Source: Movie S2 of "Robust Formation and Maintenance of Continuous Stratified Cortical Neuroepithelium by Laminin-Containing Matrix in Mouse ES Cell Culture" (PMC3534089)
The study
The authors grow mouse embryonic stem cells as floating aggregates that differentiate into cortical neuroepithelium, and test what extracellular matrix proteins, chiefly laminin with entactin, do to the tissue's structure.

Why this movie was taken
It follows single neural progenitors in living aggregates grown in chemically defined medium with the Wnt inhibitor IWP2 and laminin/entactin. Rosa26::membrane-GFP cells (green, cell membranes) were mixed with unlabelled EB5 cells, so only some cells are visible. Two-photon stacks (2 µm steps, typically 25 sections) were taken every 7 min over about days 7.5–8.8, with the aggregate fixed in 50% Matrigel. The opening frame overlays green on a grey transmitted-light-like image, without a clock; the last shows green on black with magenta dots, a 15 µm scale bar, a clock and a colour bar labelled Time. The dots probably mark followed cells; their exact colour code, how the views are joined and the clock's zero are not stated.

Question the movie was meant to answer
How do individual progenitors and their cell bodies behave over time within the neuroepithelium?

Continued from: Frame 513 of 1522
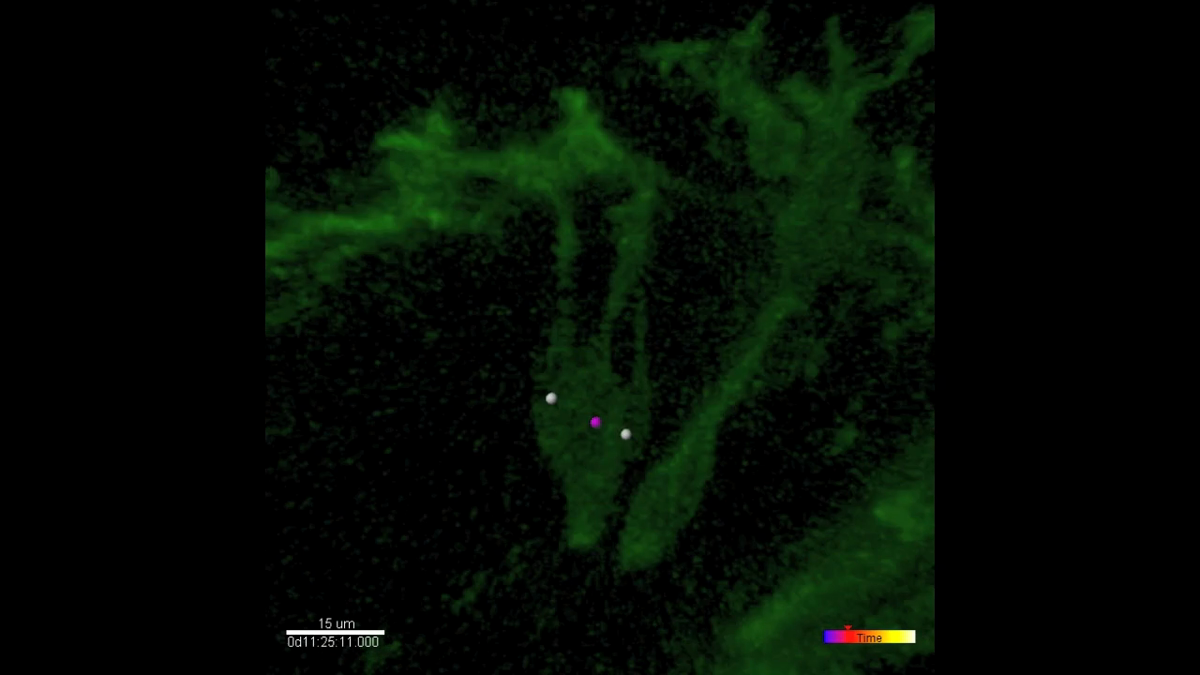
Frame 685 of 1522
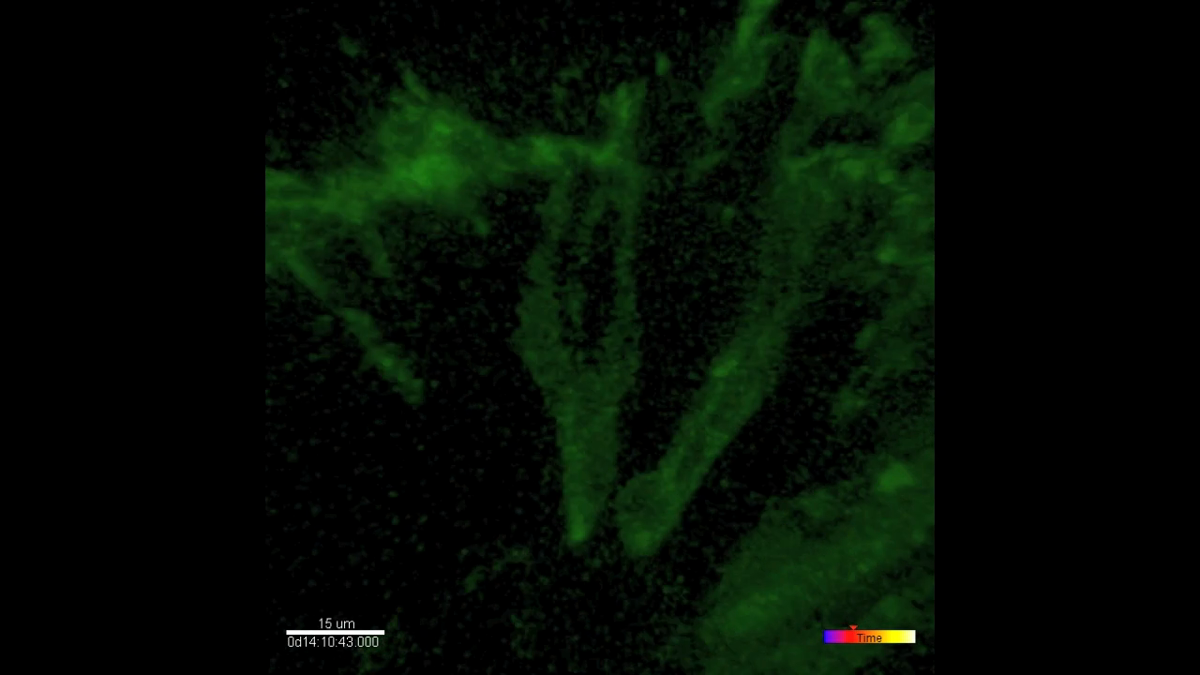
B completes its apical run and divides at the lumen, repeating A's sequence nearly three hours later. By 12h16 a sphere about 10 µm across, its membrane ringing a darker interior, sits where B was heading, with B's basal process still attached. Between 12h23 and 12h37 the authors' single mark on B becomes two, one about 6 µm basal to the other. B's daughters therefore appear stacked rather than side by side, and the cleavage plane cannot be read. From about 12h59 a stub between the two outer processes lengthens basally, its tip gaining some 12 µm by 13h49 (roughly 0.3 µm/min). It extends outward from below, so it is probably a B daughter regrowing a basal process, as one of A's did, rather than B's old process separating.

A's outer daughter continues basally, but not steadily: from about 24 µm to 31 by 12h09, back by about 5 µm while B rounds and divides, then on to 32-34 from 13h21. Such slips suit a passive ascent shaped by neighbours, as proposed in embryonic cortex, but the coincidence does not prove a cause.

The neighbouring column swells midway at 13h12, then carries a rounded apical body at 14h10. Three hours is too short for another full cycle, so this column probably holds several progenitors. Short-lived processes also reach apically from the neuronal layer, perhaps exploratory neurites or cells entering the imaged depth.

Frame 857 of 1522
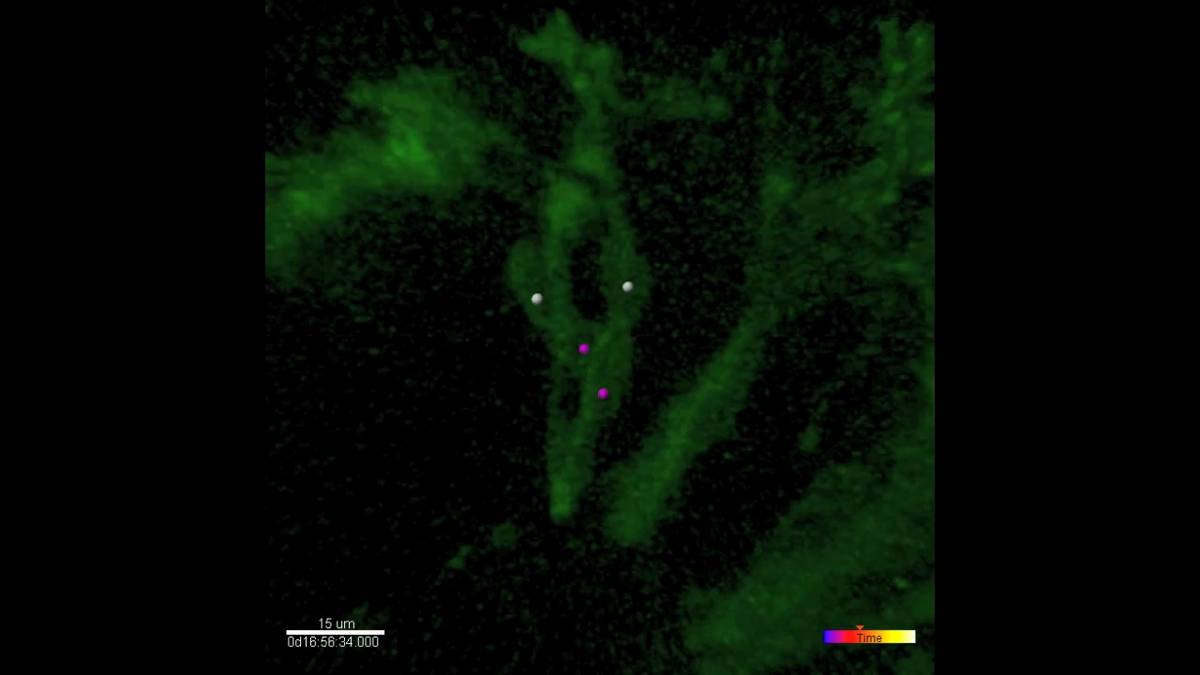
B's daughters are now in the slow basal phase, while A's daughters rise only a little further. The authors' four marks follow these two sister pairs. From 15h01 to 16h56 B's pair shifts, unevenly, from about 13 and 23 µm to 21 and 27 µm from the lumen, roughly a tenth of the speed of the apical runs. A's pair goes from about 31-32 µm at 14h18 to 35-38 µm, with most of the gain before 15h45 and little net change after it. As bodies leave the apical zone, the column thins there and a gap separates slender processes that still reach the lumen.

A's outer daughter now bulges sideways with a blunt basal end. Its basal process may have been withdrawn, or may be hidden against the adjacent one, so its fate remains open.

The neighbour's apical sphere persists to 14h39, then becomes a longer body with an internal seam by 15h01, so this cell probably divided too. The slender process reaching from the neuronal layer has disappeared, by retraction or by leaving the imaged depth.

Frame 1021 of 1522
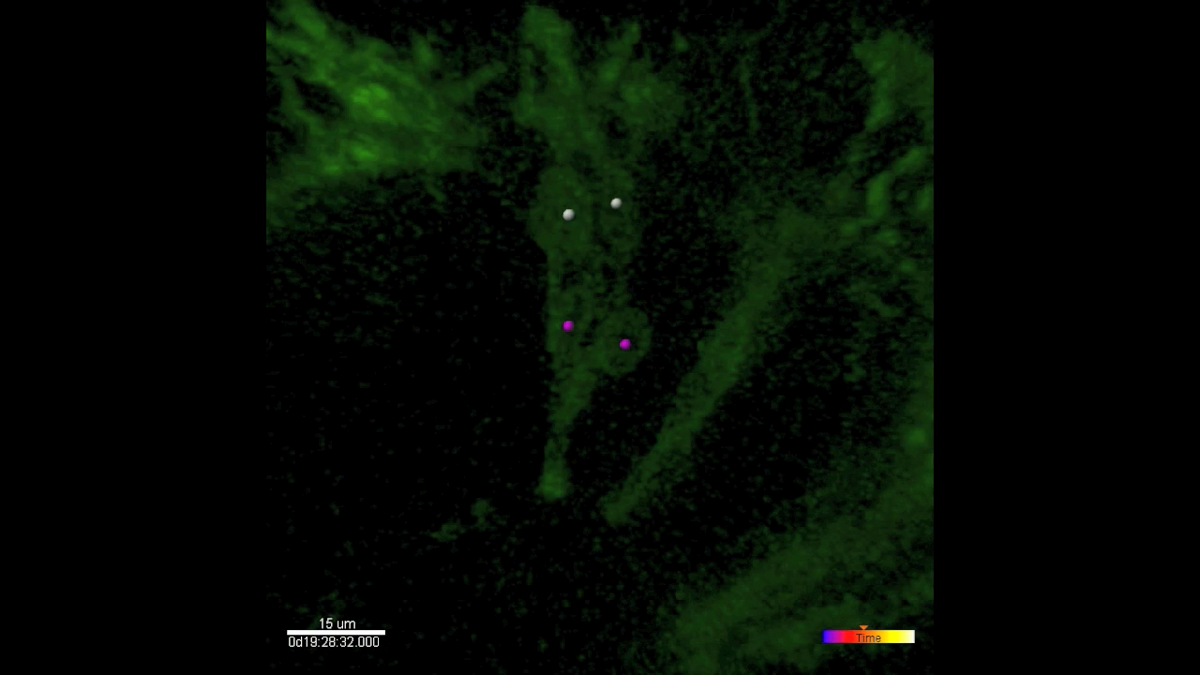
A's daughters keep rising and somewhat faster: both go from about 35-38 to 44-47 µm from the lumen in 2.5 hours, near 0.06 µm/min. Part of this may be tissue growth or drift, because the neuronal layer also recedes from the lumen. B's daughters stay lower: one holds near 26 µm, the other creeps from about 20 to 24-26 µm and bulges sideways. That rounding is far from the lumen and no division is visible, so it is probably an interphase cell body. The pairs thus settle at staggered depths above slender apical processes.

A's outer daughter keeps its blunt bulge past 18h30, then draws it back into the column; its basal process remains unresolved.

The neighbouring column shows another apical sphere, about 9 µm, at 17h47. It is gone by 18h16 and the stalk later slims, suggesting another mitosis, though no daughters resolve. Coming three hours after the last, it supports several progenitors sharing this column.

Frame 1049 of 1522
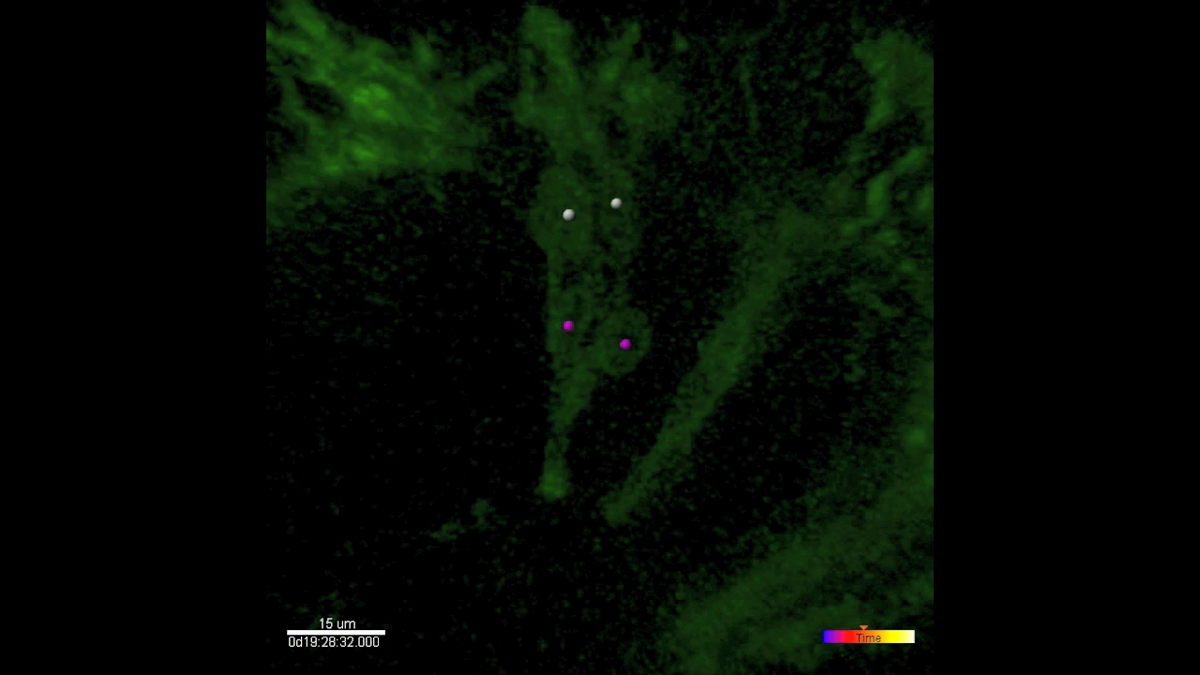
The progenitors have not moved. The clock holds at 0d19:28:32 and every cell keeps its outline, so this pause says nothing about whether the basal rise continues or has ended.

It does show where the cells stand about ten hours after A's division and seven after B's. The authors mark the two bodies within each pair alike, which supports reading them as two sister pairs: A's probable daughters at about 43-45 µm from the lumen, B's at about 23-26 µm. All four bodies lie well away from the apical border, while a slender stalk still ends there in a slightly widened foot, so at least some of these cells probably remain attached.

The rounded body of one of B's probable daughters, about 10 µm across, approaches the size of the earlier mitotic spheres. Seven hours would be a short cycle even for early mouse cortex, so interphase remains likelier than a division away from the lumen.

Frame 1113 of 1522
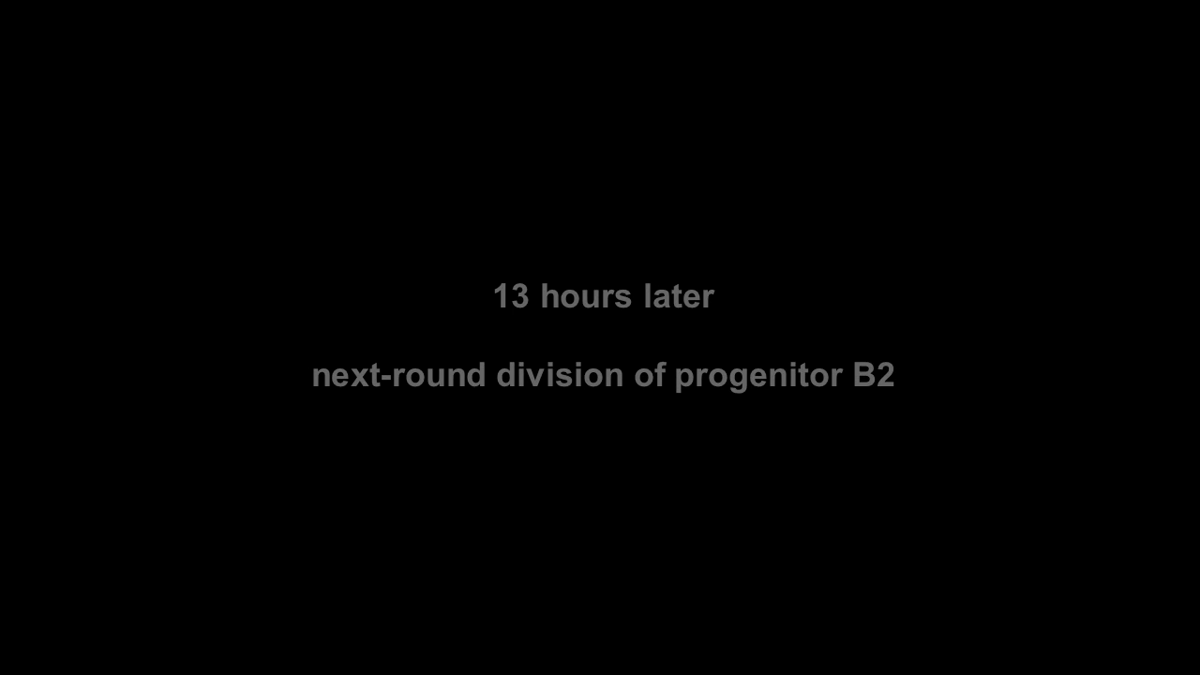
The progenitors have not moved, because the movie holds at 0d19:28:32 and then skips ahead. The authors' labels do settle the lineage: the more basal pair is A1 and A2, the more apical pair B1 and B2, as I inferred. With the borders redrawn, their shared column spans the tissue, from a foot on the lumen almost to the basal outline, with A1 and A2 about 60% of the way out.

The title announces that B2 will divide again, which would make it a cycling progenitor rather than a new neuron. If the 13 hours run from this held moment, B2's cycle since B's division near 12h30 is about 20 hours, slightly longer than the roughly 8-18 hours reported for mouse cortex. If the rounded body is B2, that supports interphase here, but the shared label does not say which body is which. B2's next apical run and division remain to be seen.

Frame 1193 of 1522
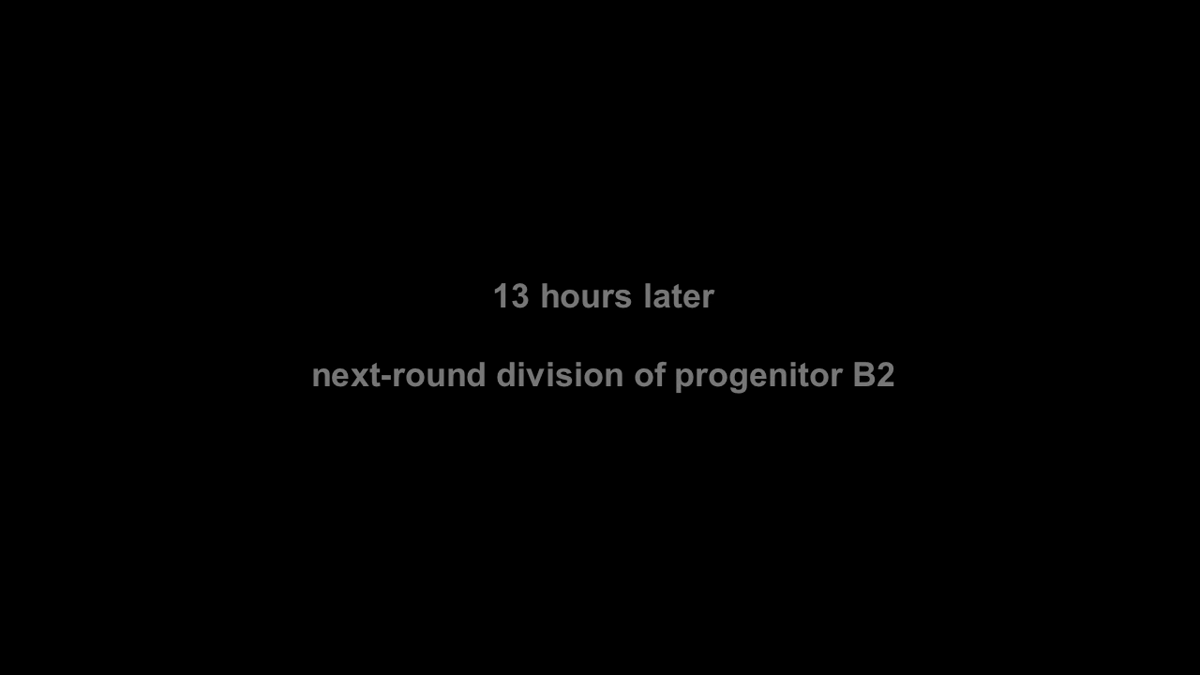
No cells are visible during this interval, because the movie is still on the title announcing B2's next division, so it adds no evidence about how B2 or its sister behaves. The skipped 13 hours would cover most of B2's interphase, probably including S phase and perhaps any further basal rise, so where its body went and whether it kept its apical attachment throughout are unobserved here. Linking the cell that reappears to B2 will rest on the authors' tracking.

Counted from the held clock, the movie should resume near 32h30. That roughly fits the stated imaging period of about 31 hours if the clock started with it, and keeps my estimate of a roughly 20-hour cycle plausible. If B2 is a cycling progenitor like A and B, its body should descend quickly to the lumen, round up and divide there.

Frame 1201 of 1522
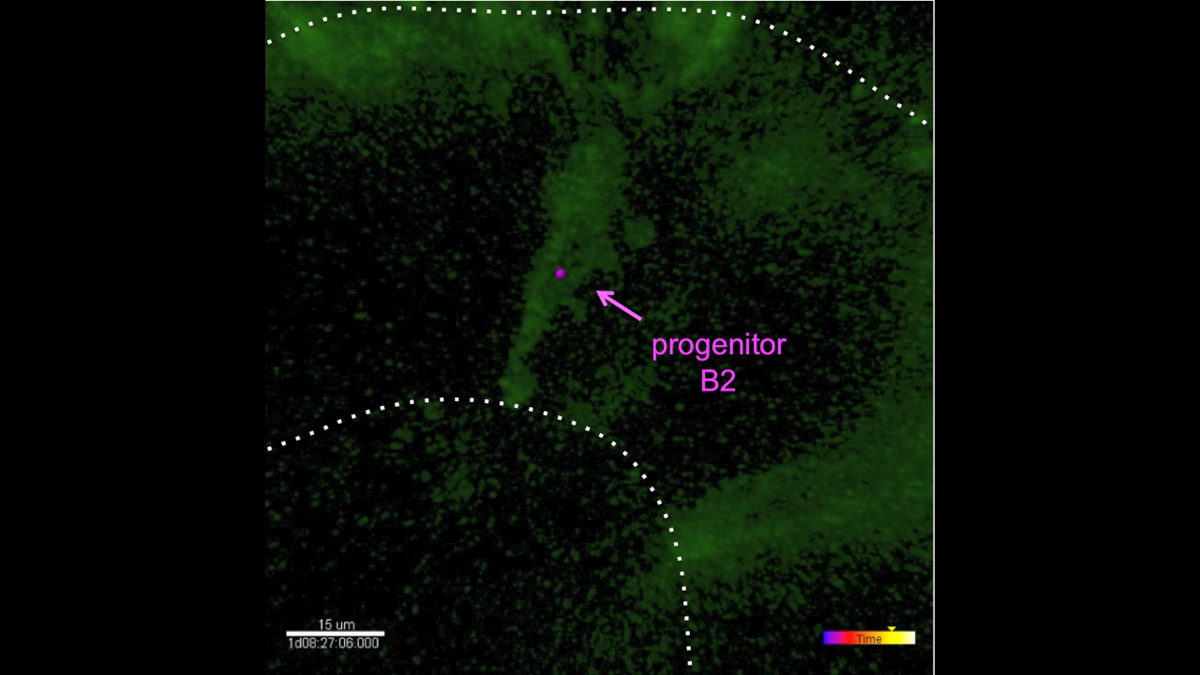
B2 reappears as an interphase progenitor, still part of a column anchored at the lumen and not yet rounded for mitosis. The clock reads 32h27, so the 13 hours do run from the held moment, and B2 has gone about 20 hours since B's probable division without being shown to divide. Its mark lies about 21 µm from the apical border, close to the 23-26 µm where B's daughters stood before the gap. B2 may have stayed at that depth, or risen and begun its descent unseen. If it is about to divide, it is probably in G2, though position alone cannot fix the phase.

The column narrows to a stalk with a slightly widened foot on the lumen, suggesting that at least one of its cells has kept its apical attachment. Its broadest part lies basal to B2's mark and may hold other cell bodies, perhaps B1 or A's daughters, but the weak, grainy membrane signal does not separate them.

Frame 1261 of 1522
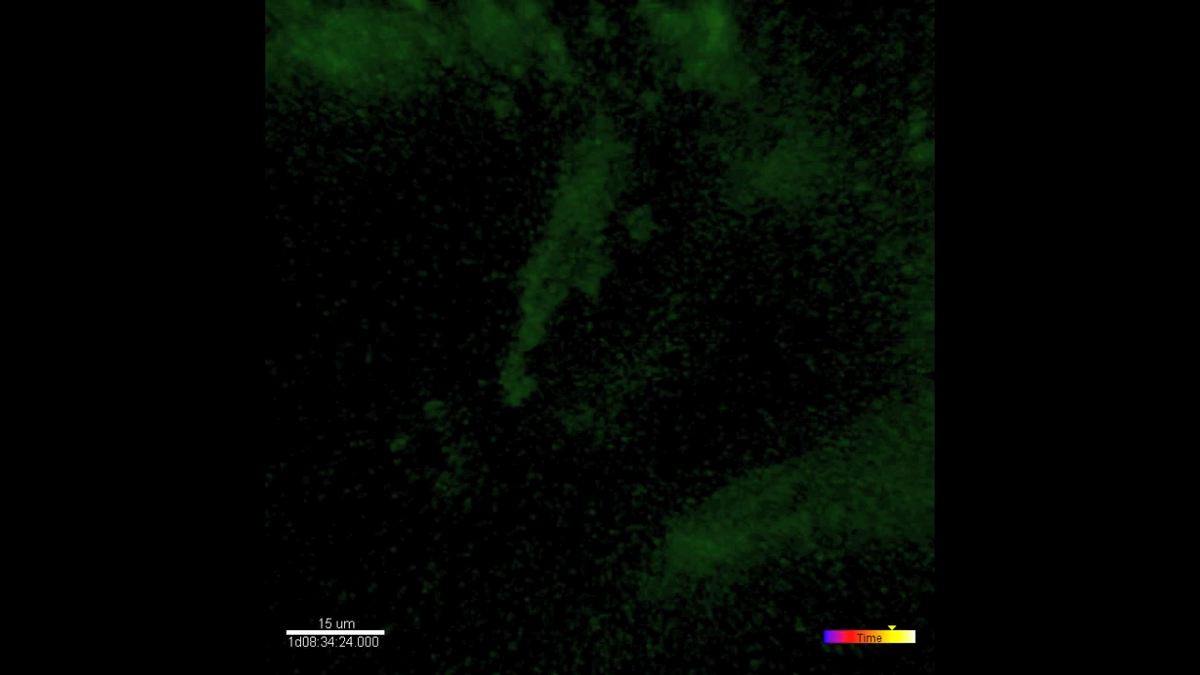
B2 has not visibly begun its apical run. Only about seven minutes pass on the clock, a single imaging step, and the column keeps its form: a slim stalk about 4 µm wide ending in a slightly widened foot at the lumen, with a broad basal part. No rounded, roughly 10 µm body sits at the apical end, so the column shows no sign of mitosis there yet. At the pace of the earlier apical runs, about 0.5 µm/min, B2 would have moved only 3-4 µm. With its mark gone and the signal weak, so small a start could be missed.

The broad part now ends apically in a clearer shoulder on one side, around 16-20 µm from the lumen and near B2's last marked depth. This could be the lower edge of B2's cell body or of a neighbour's, but the change is too slight to count as descent. The stalk below remains the path B2 would be expected to take.

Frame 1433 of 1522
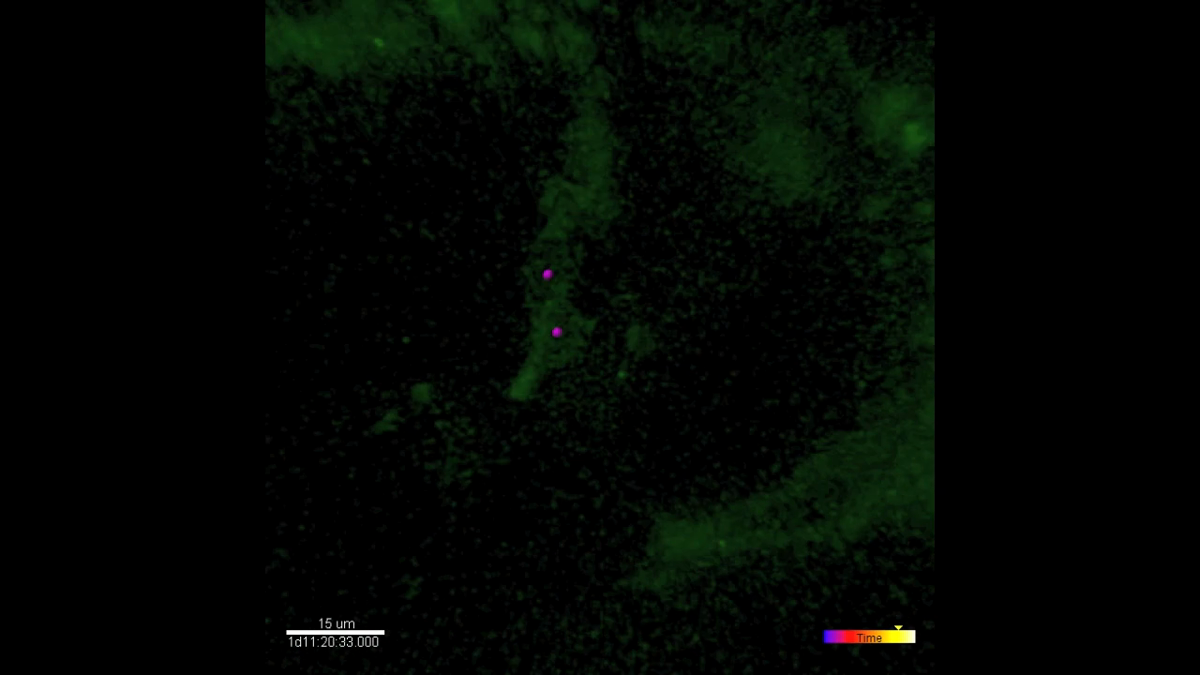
B2 completes its apical run and divides at the lumen, showing that a daughter of a tracked division is itself a cycling progenitor. The shoulder creeps only about 4 µm apically by 33h03, which supports it being B2's lower edge. Within the next 22 minutes an oval body about 10 µm wide sits on the apical border, implying a fast final slide of about 0.5 µm/min, like A's and B's. A thin basal process still links it to the cells above. By 33h54 two daughters lie side by side along the border, so cleavage was roughly perpendicular to it, as in A. B2's cycle was therefore about 21 hours.

The daughters then re-elongate above a shared tapering foot and rise slowly, from about 8 and 5 to 20 and 12 µm by 35h20 (roughly 0.1 µm/min). The one that leads sits under the retained basal process. The more apical one puts out a stub at 34h00 that is about 10 µm long by 34h07, then arches to the basal cell bodies by 34h23 and stays visible in pieces until about 34h58. It is probably regrowing a basal process, as after A's and B's divisions, although the weak signal does not show whether it persists. The broad basal part stays behind during B2's descent, so it contains other cells.

